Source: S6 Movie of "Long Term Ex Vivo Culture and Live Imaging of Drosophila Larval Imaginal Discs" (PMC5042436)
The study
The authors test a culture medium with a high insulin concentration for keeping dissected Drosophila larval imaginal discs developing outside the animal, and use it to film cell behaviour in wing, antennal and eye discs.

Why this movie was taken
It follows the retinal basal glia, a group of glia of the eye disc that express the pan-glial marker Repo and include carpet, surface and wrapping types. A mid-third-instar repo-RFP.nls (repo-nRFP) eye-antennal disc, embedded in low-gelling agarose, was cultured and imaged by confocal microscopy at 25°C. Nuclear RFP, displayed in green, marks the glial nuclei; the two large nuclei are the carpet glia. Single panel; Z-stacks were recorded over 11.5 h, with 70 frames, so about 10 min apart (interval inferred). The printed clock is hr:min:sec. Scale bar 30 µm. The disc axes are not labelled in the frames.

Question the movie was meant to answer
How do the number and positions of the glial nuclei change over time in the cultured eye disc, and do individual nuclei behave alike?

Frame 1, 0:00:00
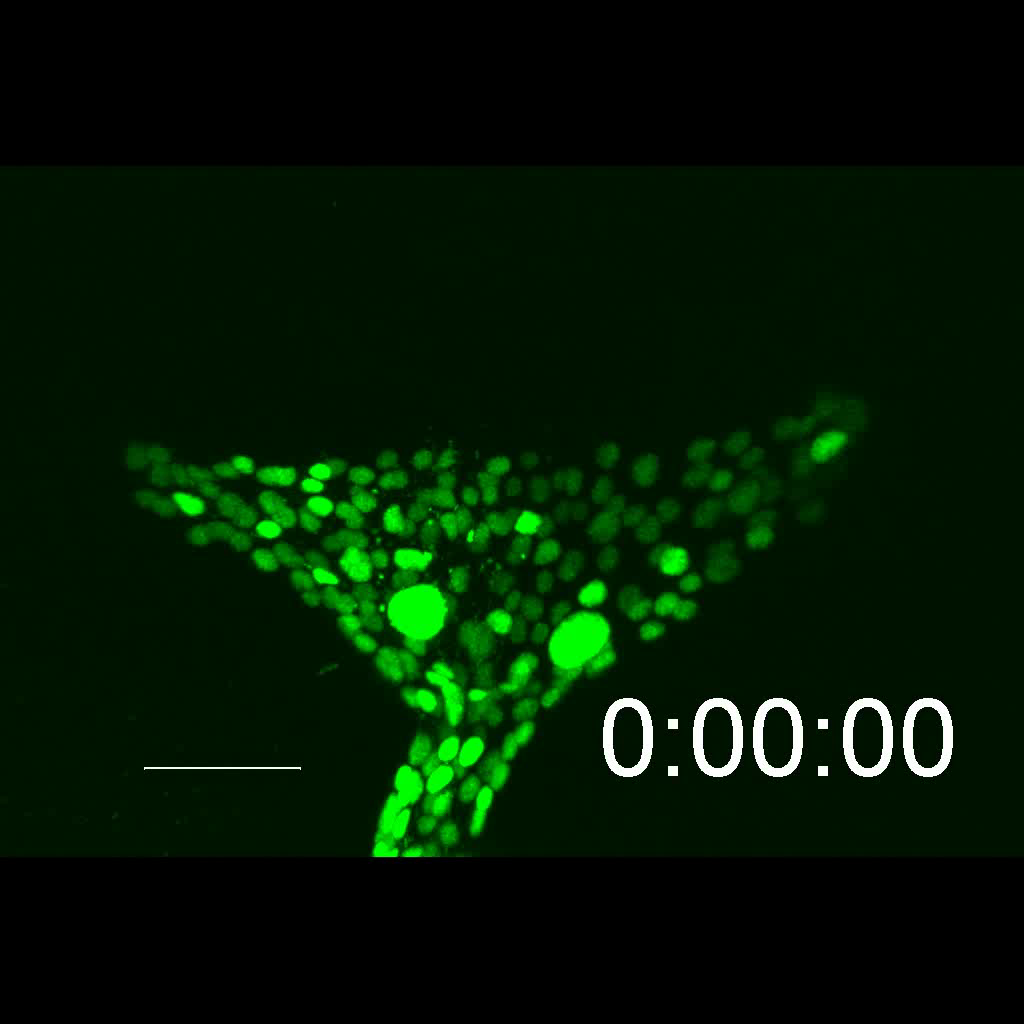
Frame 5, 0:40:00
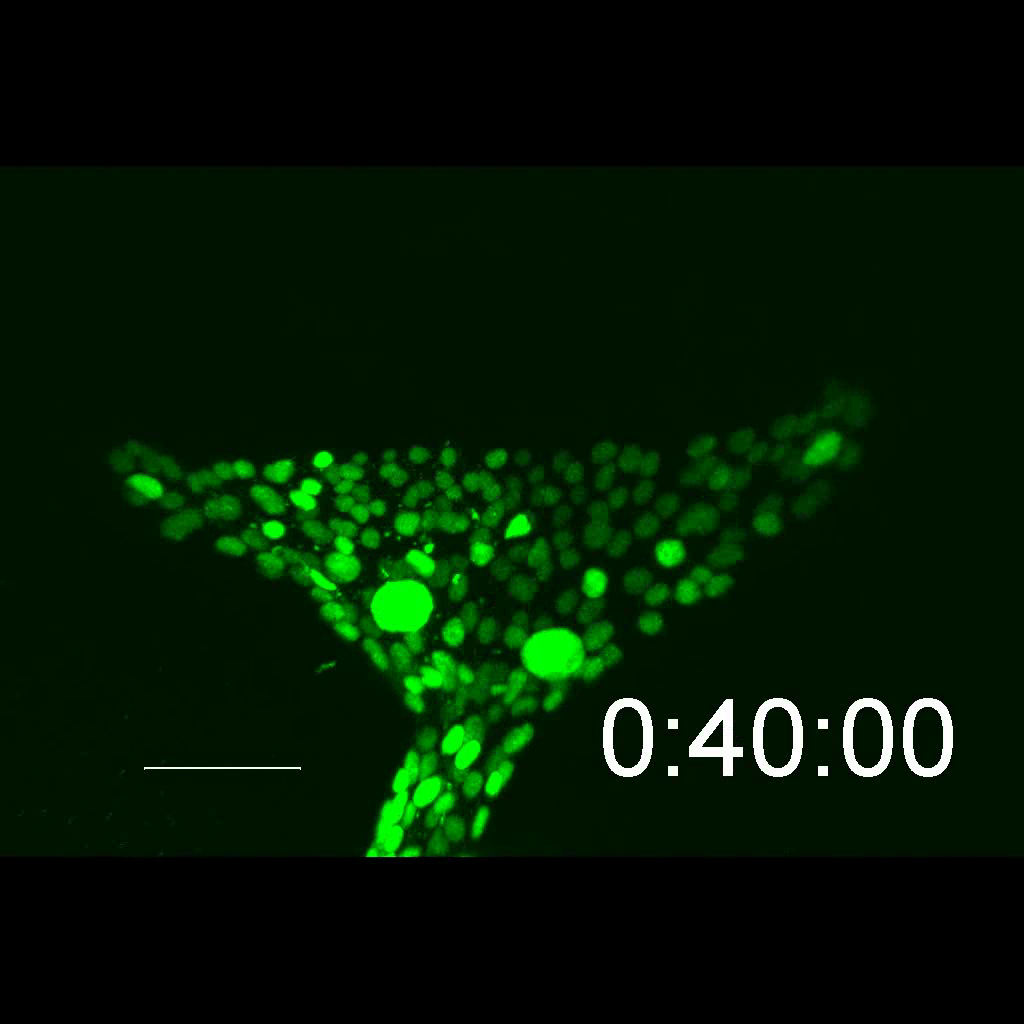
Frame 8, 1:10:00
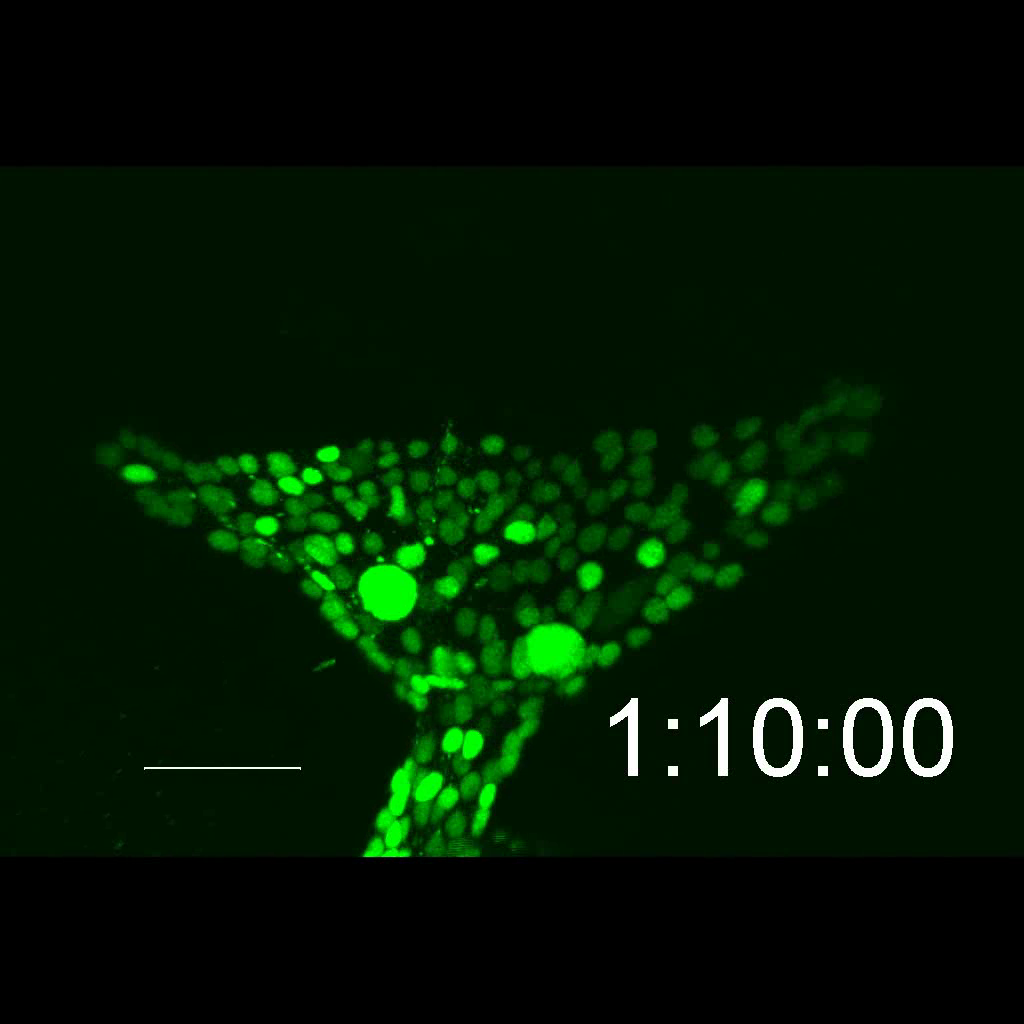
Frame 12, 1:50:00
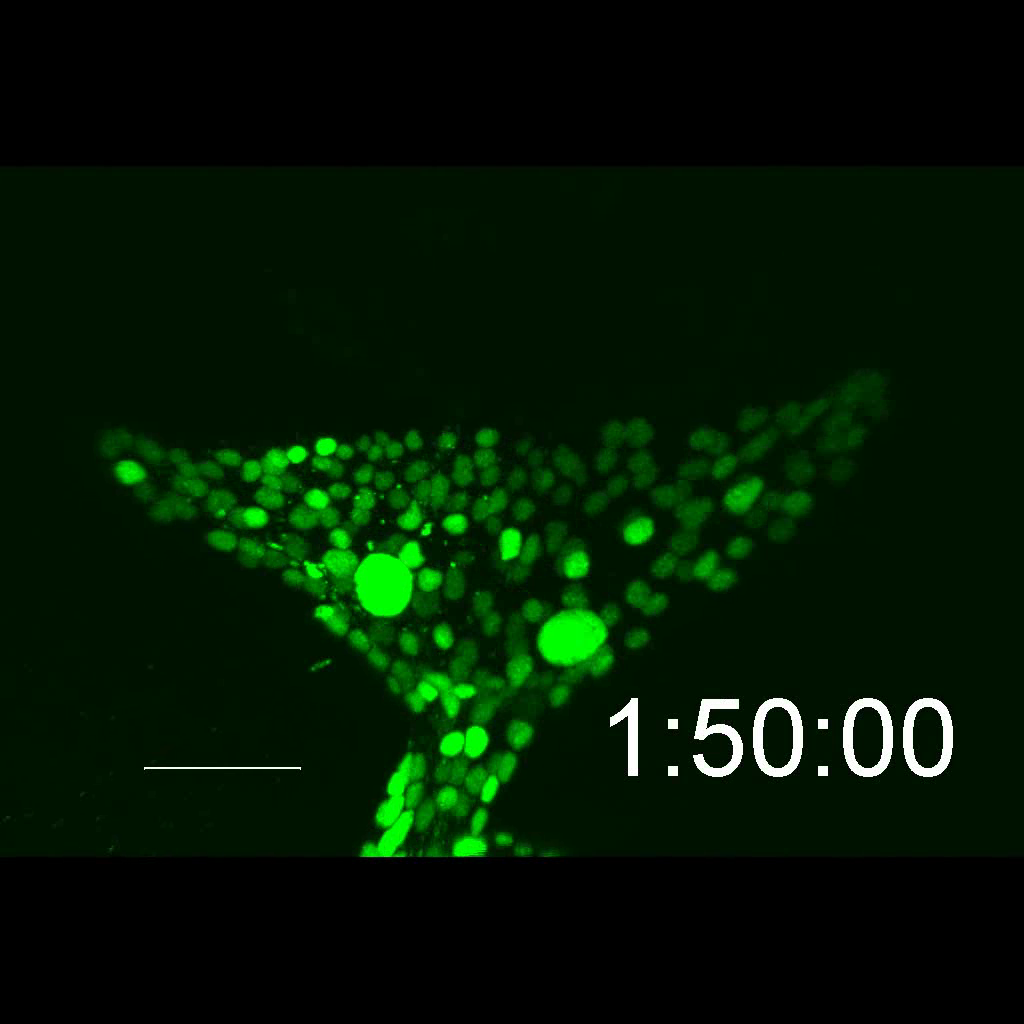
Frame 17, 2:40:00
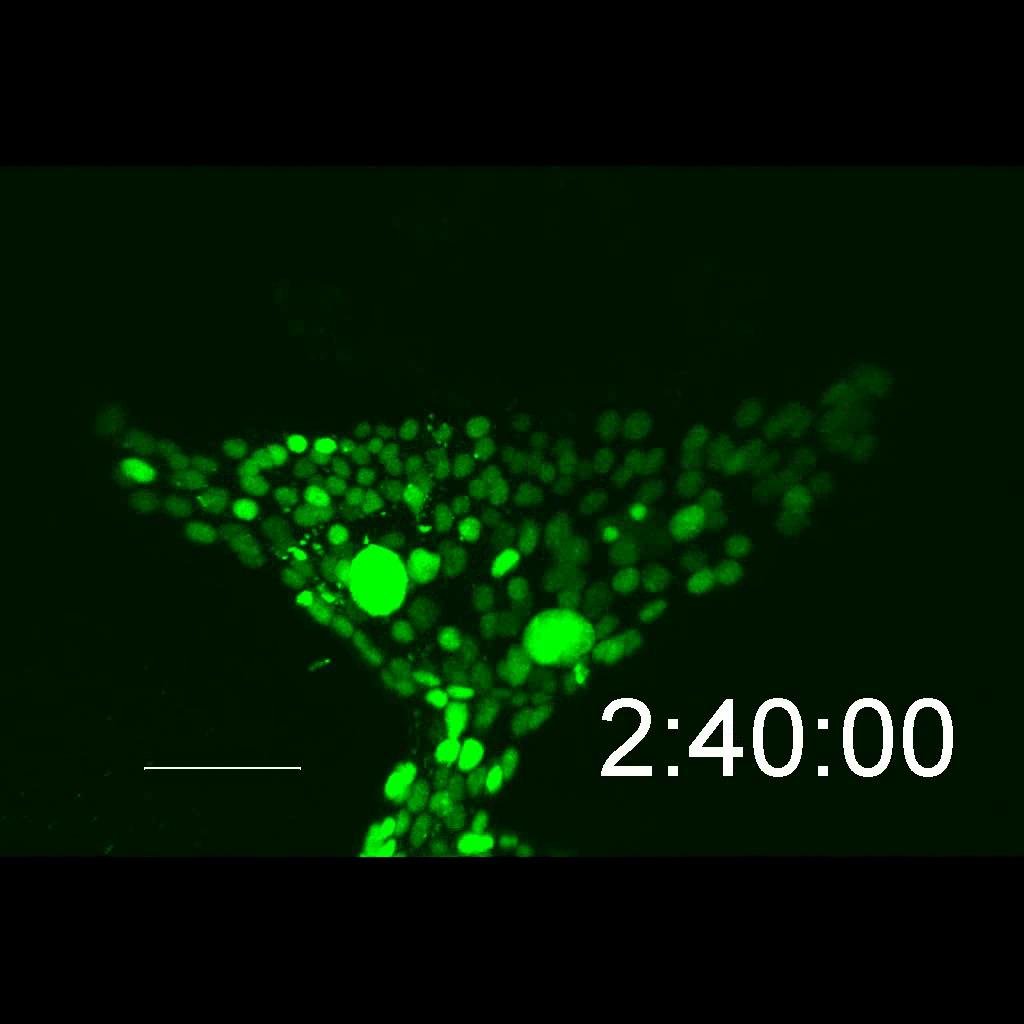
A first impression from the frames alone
RFP specks form a narrow midline track rather than a random scatter. Throughout the movie fine specks are concentrated along a narrow strip near the midline, and in several frames (around 0:50–1:10 and 3:30) they line up and reach past the leading nuclei. Random death would not predict a line that extends ahead of all glial nuclei. Inference: the specks may lie in a long glial process, in phagocytic vesicles, or along a pre-existing nerve such as the larval Bolwig nerve, which is known to pass by the eye disc into the optic stalk. A track ahead of the front would be a candidate pioneer path.

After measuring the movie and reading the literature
Glowing specks gather along the eye-disc midline
In one filmed fly eye disc, tiny specks of the glial reporter gather in a narrow stripe near the midline, which is not a path leading ahead of the glia and may lie where the two giant carpet glia meet, though that link is untested.

The tests that would identify these specks cannot be run here: there is no membrane, axon or lysosome marker, no depth, no disc without RFP and no second repo-RFP.nls disc. What follows is a pattern in one disc, with an untested cause.

Retinal basal glia enter the eye disc from the optic stalk and spread beneath the photoreceptors, covered by two giant carpet cells. In this movie small bright specks lie among the glial nuclei. The first reader saw a midline track that might lead ahead of the glia.

The stripe is real but limited. A band about 6 µm wide holds 427 detections, against 156 and 169 beside it. It exceeds a smoothed-position null in 6 of 7 ten-frame blocks; the first fails. The null is lenient, since three other movies also pass it slightly, but the excess in S6 is larger. The stripe holds 21-32% of upper-fan specks, and other bands exist. It scarcely leads the glia: in 23 of 70 frames 1-3 faint specks lie ahead, by at most 3.6 µm. The pioneer path is not supported.

The stripe stays near x 430 while the front advances about 17 µm. S11 shows a straight seam between the two carpet cells near the middle of the fan, and their septate junction is reported at the dorsoventral midline. I therefore favour vesicles or debris collecting at this seam, at about 35%. The evidence is weaker than it first seems. Relative to the carpet nuclei, the S11 seam agrees with the stripe at the last frame but not at two earlier ones. A low in the S7 nuclear profile sits at the same fraction of the fan, but I searched only near the midline, and S7 has few specks there.

Lanes along converging axons would better explain the several bands. Bolwig's nerve shares the midline, but lies in the peripodial layer and should extend beyond the glia. Death may supply material; yet caspase counts match in vivo at 6 h, when the stripe is present. Specks are easiest to see between nuclei, so visibility contributes.

No midline speck stripe was found in 3 of 3 other glial nuclear movies, though their reporters and noise differ. Fig 5C' shows specks without comment, and no paper I found describes the stripe. A repeat with a carpet membrane, an axon and a lysosome marker, keeping depth, would decide.

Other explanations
1. Lanes along converging photoreceptor axon fascicles or wrapping-glia processes. For: several bands of specks fan toward the stalk; wrapping-glia nuclei move backward along axons. Against: does not say why the midline band is strongest. Untested, no axon marker. 28%.
2. Bolwig's nerve or its sheath glia. For: it runs on the dorsoventral midline of the peripodial layer in late L3. Against: that is the other face from the basal glia (established knowledge), and the nerve should run on anteriorly, while specks stop within 3.6 µm of the front and follow it. A sheath ending at the front is not excluded, and depth is missing. 14%.
3. Random glial death alone. For: caspase-positive cells exceed in vivo at 12 h of culture. Against: at 6 h they equal in vivo, when the stripe already passes its test; position is clustered. Death may still be the source. 8%.
4. Visibility, fold, autofluorescence or surface dirt. For: left bias; easier detection in gaps between nuclei; S10 shows bright specks in both colours ahead of the front. Against: the stripe is far denser than neighbouring bins, and its end follows the front. 12%.
5. Pioneer path ahead of all glia. Against: lead at most 3.6 µm; S10 protrusions occur at several places along the front. 3%.

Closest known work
Nearest: PMC7595039 (opened at passages): the two carpet membranes form septate junction at the dorsoventral midline and lag the other glia; same place, no specks in the passages found. PMC5042436 (source, opened): carpet tiling; specks not mentioned. PMC4388393 (opened at passages): Bolwig's nerve on the same midline in the peripodial layer. PMC6449730 (opened at passages): carpet-glia junction and engulfment genes, no debris pattern. PMC5360344 (not opened, abstract only): retinal glial activation after reduced progenitor fitness. Left as new: only the speck stripe in one disc, and the untested idea that it marks the seam.

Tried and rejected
A first difference-of-Gaussians detector picked up bright nuclei (about 160 per frame) and was replaced. The strip test in S7, S8 and S10 passed its null slightly, off the midline in S7 (x 337, not 427), which shows the null to be lenient. The position of the S11 seam relative to the carpet nuclei agrees with S6 only at frame 135, not at 70 or 101. The automated S6 nuclear minimum fell at x 402, not at the stripe, so no cleft is claimed in S6. Single specks were not tracked: 10-min steps are too long for it. Refilling of the stripe was dropped as a finding, for lack of a chance level.

